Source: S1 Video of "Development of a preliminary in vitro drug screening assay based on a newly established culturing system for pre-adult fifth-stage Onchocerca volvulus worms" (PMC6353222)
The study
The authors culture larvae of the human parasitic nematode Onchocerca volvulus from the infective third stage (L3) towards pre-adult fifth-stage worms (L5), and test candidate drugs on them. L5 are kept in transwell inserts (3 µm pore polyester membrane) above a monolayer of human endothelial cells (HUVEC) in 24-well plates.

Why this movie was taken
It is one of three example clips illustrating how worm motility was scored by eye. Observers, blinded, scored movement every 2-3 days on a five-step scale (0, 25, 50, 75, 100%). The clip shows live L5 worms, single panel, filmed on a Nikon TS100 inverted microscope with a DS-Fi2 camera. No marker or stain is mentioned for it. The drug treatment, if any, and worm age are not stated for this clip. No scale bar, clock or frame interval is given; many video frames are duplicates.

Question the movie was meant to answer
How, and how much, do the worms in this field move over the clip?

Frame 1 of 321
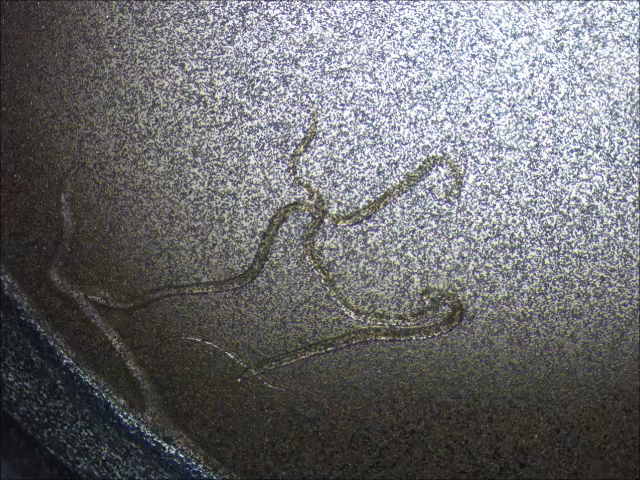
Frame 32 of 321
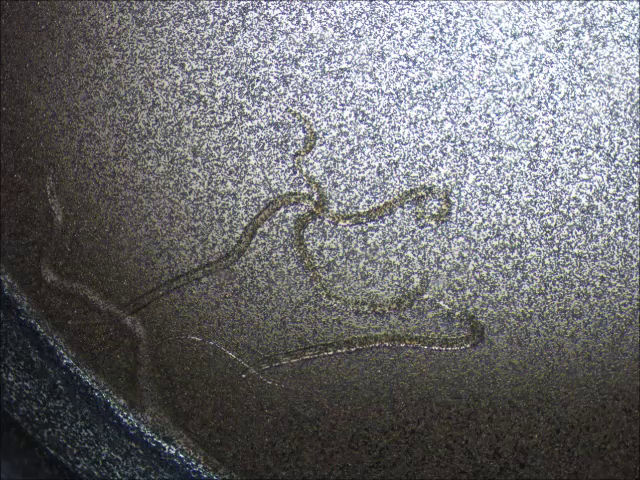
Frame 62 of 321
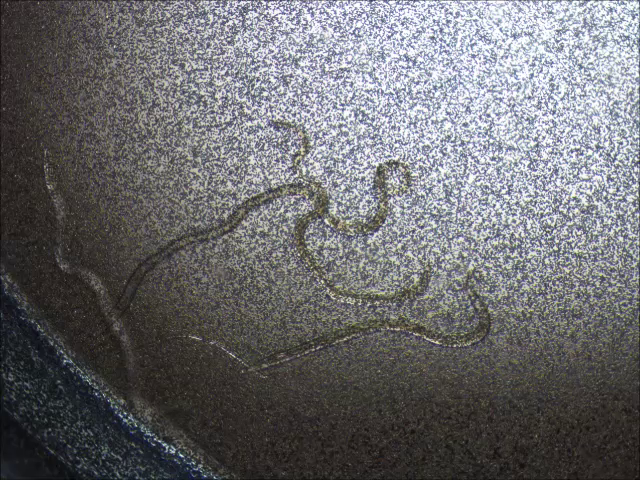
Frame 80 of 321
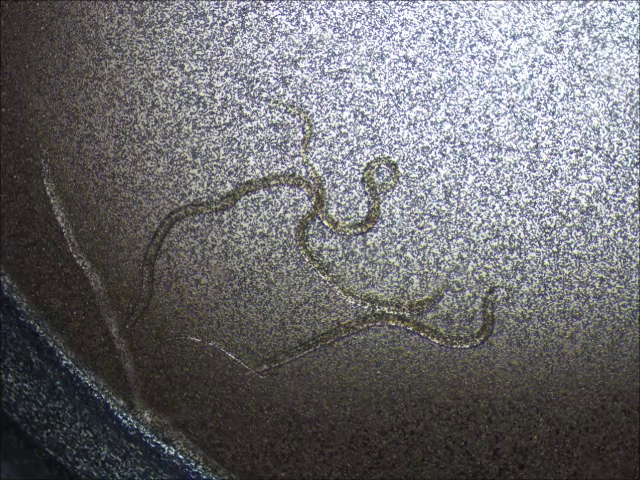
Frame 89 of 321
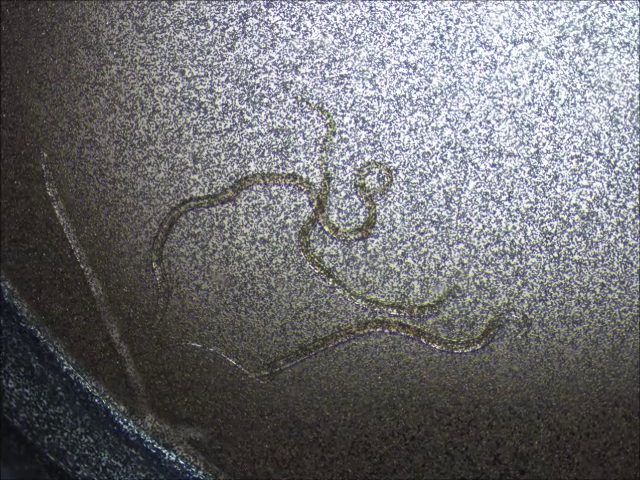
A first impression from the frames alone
One worm end always curls to the same side, while its other end and a neighbour's end reverse. In the sampled frames, the terminal hook or ring of the free arm always turns to the same side. This holds in the rings (10-32, 73-91, 164-219), the partial releases (95-100, 134-137) and after the arm swings over the slim worm (262-319). The bend at its base always has the opposite sign, so the arm keeps an S pattern that only deepens and relaxes. The same worm's wallward arm reverses curvature around 256-280, and the lower worm's outer end switches side between about 82 and 95, so reversal is possible in this culture. Nematodes on a flat surface usually bend dorsoventrally, and adult Onchocerca males are known to have a ventrally curled tail. The fixed sign could therefore mark a tail with a one-sided bias, a sex-specific posture, uneven muscle tone, or an injury or drug effect on one side. The notes stress that bends grow in place, but not that their sign is fixed. I cannot identify head, tail or sex here.

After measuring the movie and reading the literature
Worm's curling tip does reverse late on
One end of a young river-blindness worm curls to the same side for most of a clip, but in the last 14 of 112 distinct pictures its tip clearly bends the other way, so that end is not locked to one side.

Some limits first. Head, tail, sex and ventral side cannot be identified in this clip, body roll cannot be tested, and the other two movies offer no matched comparison.

The first reader saw one end of a thick Onchocerca volvulus pre-adult always hook to the same side, and suggested a one-sided tail, a sex-specific posture or damage. It set its own test: find any distinct frame in which the tip clearly turns the other way.

The membrane pattern hides the tip in raw frames. Because it is static apart from a small stage drift, the movie could be aligned and the background removed. The 321 frames reduce to 112 distinct pictures.

For most of the clip the reader is right. Up to about frame 274 the hook or ring nearest the tip is clockwise, base to tip, through about three rounds of tightening and relaxing. In open postures at 95-152 the two terminal 15-pixel stretches each turn about 20-70 degrees clockwise. The bend at the arm's base is opposite, as described.

Then it changes. While the arm swings over the slim worm, the tip is almost straight and blurred. At frame 280 its last 15 pixels turn counterclockwise by about 100 degrees. By 307-319 that bend spans 40-45 pixels, with the old clockwise bend behind it. All 14 distinct pictures from 280 to 319 show this: 14 of 112. The reader had counted these as supporting cases, probably because the tip is faint and the S behind it is unchanged. The fixed-sign claim fails its own test.

The comparison cases hold, on thinner evidence. The wallward arm of the same worm reverses in four usable traces, and the lower worm's tip gains an opposite hook around frames 74-80, by eye.

The simplest account is ordinary coiling: a same-side run ended by an opposite bend at the tip. The paper labels this clip 100% motility, 'constant coiling movement', which argues against paralysis. Long same-side runs are unsurprising in nematodes: C. elegans deep coils are ventrally biased over symmetric shallow turns, and bends in Brugia microfilariae generally begin at the head. A steady wave is not shown here, because the older bend does not move further from the tip after 280.

Against this reading, all closed rings are clockwise, and the tip probably lifted and could have twisted before 280. So a partial bias, or a local twist, survives. One end of one worm and about three linked cycles cannot establish either. This is a long same-side run, not a demonstrated asymmetry.

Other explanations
1. Incomplete side bias: the deepest curls favour one side (dorsoventral bias, male-type tail), opposite bends allowed. About 14%. For: 98 of 112 distinct images show no clear opposite hook, and all closed rings are one-sided. Against: about three non-independent cycles in one end, and the opposite bend is not shallow (-126 to -147 deg over 30 px in 12 traced frames).

2. Twist or roll of the end turned a fixed ventral curl over. About 8%. For: the tip blurs at 244-274, so it probably left the membrane before the reversal. Against: the neighbouring clockwise bend keeps its sign, so a twist would be confined to the last ~45 px. Not excluded.

3. Injury, one-sided paralysis or drug effect. About 2%. Against: the tip bends both ways, and the paper labels the clip as full motility; treatment is not stated.

4. Artefact: wrong worm at the crossing, mirrored or spliced frames, subtraction ghost. About 1%. Against: continuous registration, limb followed through 244-283, proximal part visible in raw frames, tip moves with the worm. The last tip portion is faint in raw frames.

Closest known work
Nearest by behaviour: PMC5030097 (opened): C. elegans deep coils are ventrally biased over a symmetric background of shallow turns. Same: a run of same-side deep coils with opposite bends possible. Differs: many animals with known head and ventral side.

Nearest by organism: PMC11161659 (opened): in Brugia malayi microfilariae a bend 'generally originated at the head region and propagated along the body to the tail region'. Differs: species, stage, agar; adults were not scored by signed bending.

PMC3391229 (opened): C. elegans curvature generated at the head and passed back, with abrupt jumps in phase and amplitude.

PMC7365463 (opened): same O. volvulus L5 coiling score, no sidedness.

PMC2715377, PMC8374539 (search entries only): male tail posture and ventral tail curling in C. elegans mating.

Left as new: nothing established. No paper on curl sidedness in O. volvulus L5 appeared in six searches, but the fixed side is not true here.

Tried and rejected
Early tracers stopped short, failed or jumped at ring self-crossings; negative values for rings in a check come from those jumps. Only a check traces of open postures are used, without 277 and 292; 224-242 gave no trace. Wallward-arm traces often doubled back and the lower-worm traces failed, so four wall traces are quoted and the lower worm is by eye. Splice and mirror rejected by registration. Reading the reversal as a steady wave from the tip was rejected as unproven, because the older bend's distance from the tip does not grow after 280. S2 and S3 could not serve as controls. Aside: in S3, labelled 0% motility, one looped worm's free end swings in frames 1-61, before any stage shift; not pursued.

